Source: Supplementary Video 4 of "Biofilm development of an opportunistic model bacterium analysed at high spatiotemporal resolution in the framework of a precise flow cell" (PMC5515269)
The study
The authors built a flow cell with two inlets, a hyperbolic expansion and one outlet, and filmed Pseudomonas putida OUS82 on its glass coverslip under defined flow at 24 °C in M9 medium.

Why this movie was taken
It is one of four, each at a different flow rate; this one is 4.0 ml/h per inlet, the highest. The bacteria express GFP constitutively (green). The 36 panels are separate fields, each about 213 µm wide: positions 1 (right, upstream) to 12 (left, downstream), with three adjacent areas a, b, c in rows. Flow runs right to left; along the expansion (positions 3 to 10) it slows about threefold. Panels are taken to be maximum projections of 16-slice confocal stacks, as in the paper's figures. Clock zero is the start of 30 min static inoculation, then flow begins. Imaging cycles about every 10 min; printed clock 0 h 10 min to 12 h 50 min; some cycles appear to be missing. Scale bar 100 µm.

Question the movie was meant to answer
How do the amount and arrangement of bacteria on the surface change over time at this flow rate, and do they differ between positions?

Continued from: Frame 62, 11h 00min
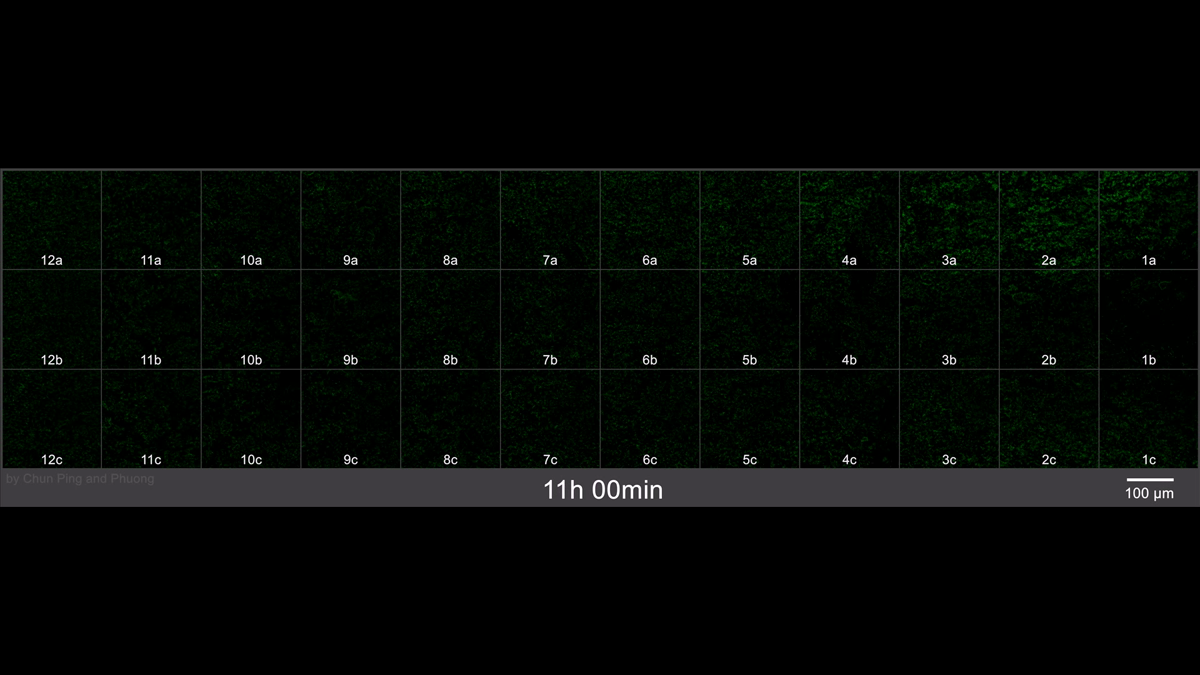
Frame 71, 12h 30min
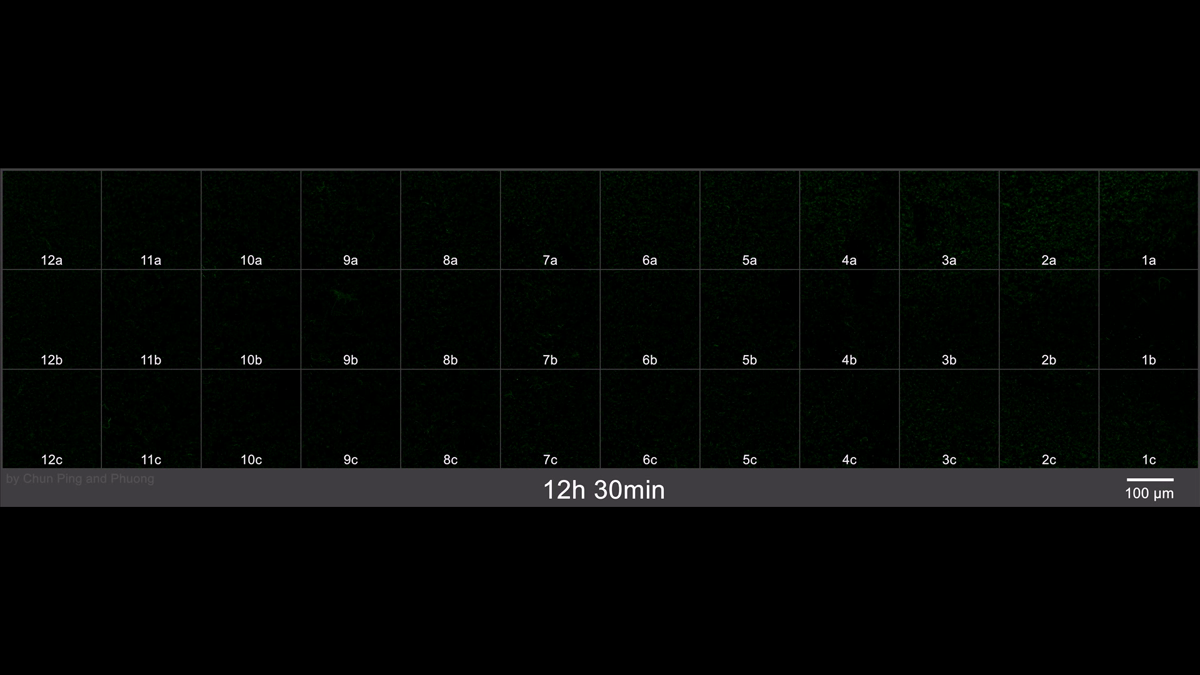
Dispersal has run down to a thin, still-fading scatter of residual cells, and no field shows regrowth even after 90 min more of fresh medium. In 2a the short pieces left by the old colonies dissolve into fine, even grains by about 11 h 50 min, then mostly dim without changing their arrangement. The early part therefore probably includes real cell loss, while the later part could be largely falling GFP per cell in starved cells, or bleaching.

The ring in upper 2b keeps its place past 12 h and is only a trace by 12 h 30 min, so some cells stayed anchored for hours. A small patch in upper 9b fades by about a quarter while its surroundings lose about half, which uniform bleaching would not explain. It lies where a colony stood before dispersal, so it is a remnant rather than a trapped newcomer; its cells may retain adhesin or be bound by matrix. A thin thread trails from it, and a curved strand, roughly 50 µm along its length, stands out in upper 1b as its neighbours disappear. Both are far longer than a single rod, so they may be filamentous cells, cell chains or matrix strings carrying cells.

Row a at positions 1 to 4 still holds most of the signal, beside nearly bare 1b. The pattern left by dispersal thus persists, and average flow speed alone does not account for it.

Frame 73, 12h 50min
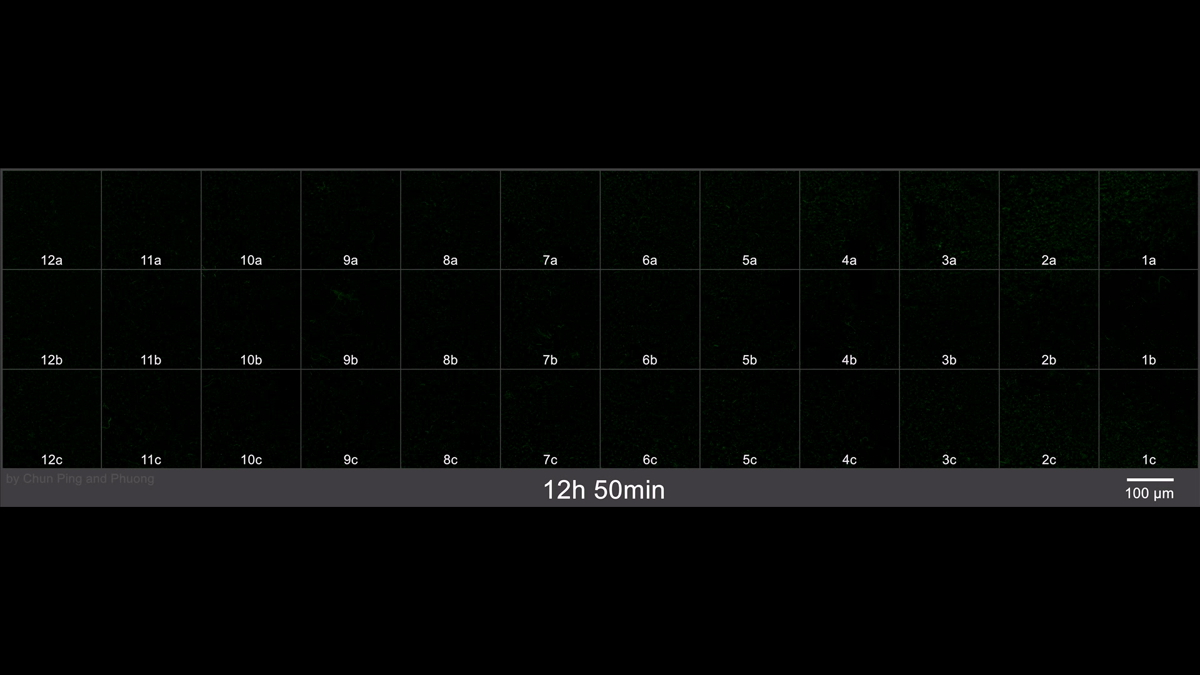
The residual population is almost static, and it ends the movie without regrowth. In 2a and 3a the scatter of grains dims slightly in each ten-minute step while its broad arrangement stays the same, so gradual GFP loss in starved cells, or bleaching, explains this interval better than renewed dispersal. Slow departure of single cells cannot be excluded.

Some structures are still anchored: the patch in upper 9b and a faint trace of the ring in upper 2b keep their places against the flow. The thin strand in upper 1b also stays attached, but it opens from a tight curve toward a hairpin with a straighter leg. It therefore looks flexible, and its length hardly changes, so there is no clear sign that it is growing. The cells in these remnants probably retain adhesin, or matrix still ties them down. The grains in 2a are probably real cells rather than detector noise, because 1b stays nearly black.

Across the movie, then, attached growth was similar at all positions until about 8 h 30 min. Dispersal began downstream, spread upstream and left most biomass in row a at positions 1 to 4. Depletion lowering c-di-GMP remains plausible but untested.

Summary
*Pseudomonas putida* builds this biofilm from scattered founders that attach, divide in place and later release their descendants. Few specks are visible at 10 min. Most founders hold position under flow from about 40 min, and daughters stay beside them, probably through LapA-type adhesion. Small microcolonies are clear by 5 h 20 min, and close neighbours merge from about 6 h 30 min. From 4 h to 8 h 20 min the covered area grows almost exponentially, doubling about every 75 min. It peaks near 30% at about 8 h 50 min, and later, at 9 h 10 to 9 h 30 min, in upstream row a.

Dispersal then overtakes growth. Specks appear at position 12 by 8 h 30 min, and colonies dim and loosen inside. Loosening reaches positions 4 and 5, and row c even at 1 to 3, by 8 h 50 min, and is widespread at 1 and 2 by 9 h 00 to 9 h 10 min, while row a upstream holds until about 9 h 20 to 9 h 30 min. Remnants then fade until 12 h 50 min without visible regrowth. In other *P. putida* work, starvation lowers c-di-GMP so that LapG cuts LapA (PMC5741744). Depletion of carbon or oxygen could do the same here, but none of these was measured.

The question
Surface biomass rises from sparse cells to separate, then partly merged, microcolonies, and falls after about 8 h 40 min to a faint scatter (compare 10 min, 7 h 00 min, 8 h 40 min and 12 h 50 min). Growth is similar at all positions: the area doubles in 68 to 77 min everywhere between 4 h and 5 h 50 min, with founder spacing setting most local differences. Dispersal differs: it starts downstream and last empties row a at positions 1 to 3 (8 h 40 min, 9 h 30 min).

The movie answers the timing and arrangement clearly, but amounts only partly, because projected GFP is not biomass and late fading may include lower GFP or bleaching. It cannot show the effect of flow rate alone, since distance downstream changes along with speed. Three companion movies with the same layout (Supplementary Videos 1 to 3) disperse earlier, their signal peaking between about 5 h 50 min and 8 h 10 min, and at a smaller covered area. That would fit faster flow delaying dispersal, but they also began with more founders, so flow and density are not separated.

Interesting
Dispersal advances against the flow, from position 12 at 8 h 30 min to position 1 by about 9 h. All three companion movies also start downstream; in Supplementary Video 1 the front takes about 70 min to travel from position 12 to 1. Medium depletion or a signal building up downstream could do this. I am confident of the order, unsure of the cause. Quorum-sensing surfactants, which collapse microcolonies in another *P. putida* strain (PMC4309448), are one candidate signal route. Oxygen sensors, a c-di-GMP reporter, reversed flow, matched founder densities and a *lapG* mutant would test it.

Upstream row a keeps bright colonies at 9 h 30 min while adjacent 1b is nearly bare. Row a does not outlast the other rows in this way in the three companion movies, so this may be particular to this run, perhaps an imbalance between the two inlets. The pattern is clear, the explanation a guess. Swapping inlets, dye tracing and replicate chambers would help.

Colonies such as the joined pair in 2a open inside while their outlines last. Adhesion may fail throughout the colony, or first in starved interiors, rather than shear stripping the rims. I am moderately confident, since projections hide depth. Faster z-stacks with LapA labelling and viability staining would separate release from lysis or GFP loss.

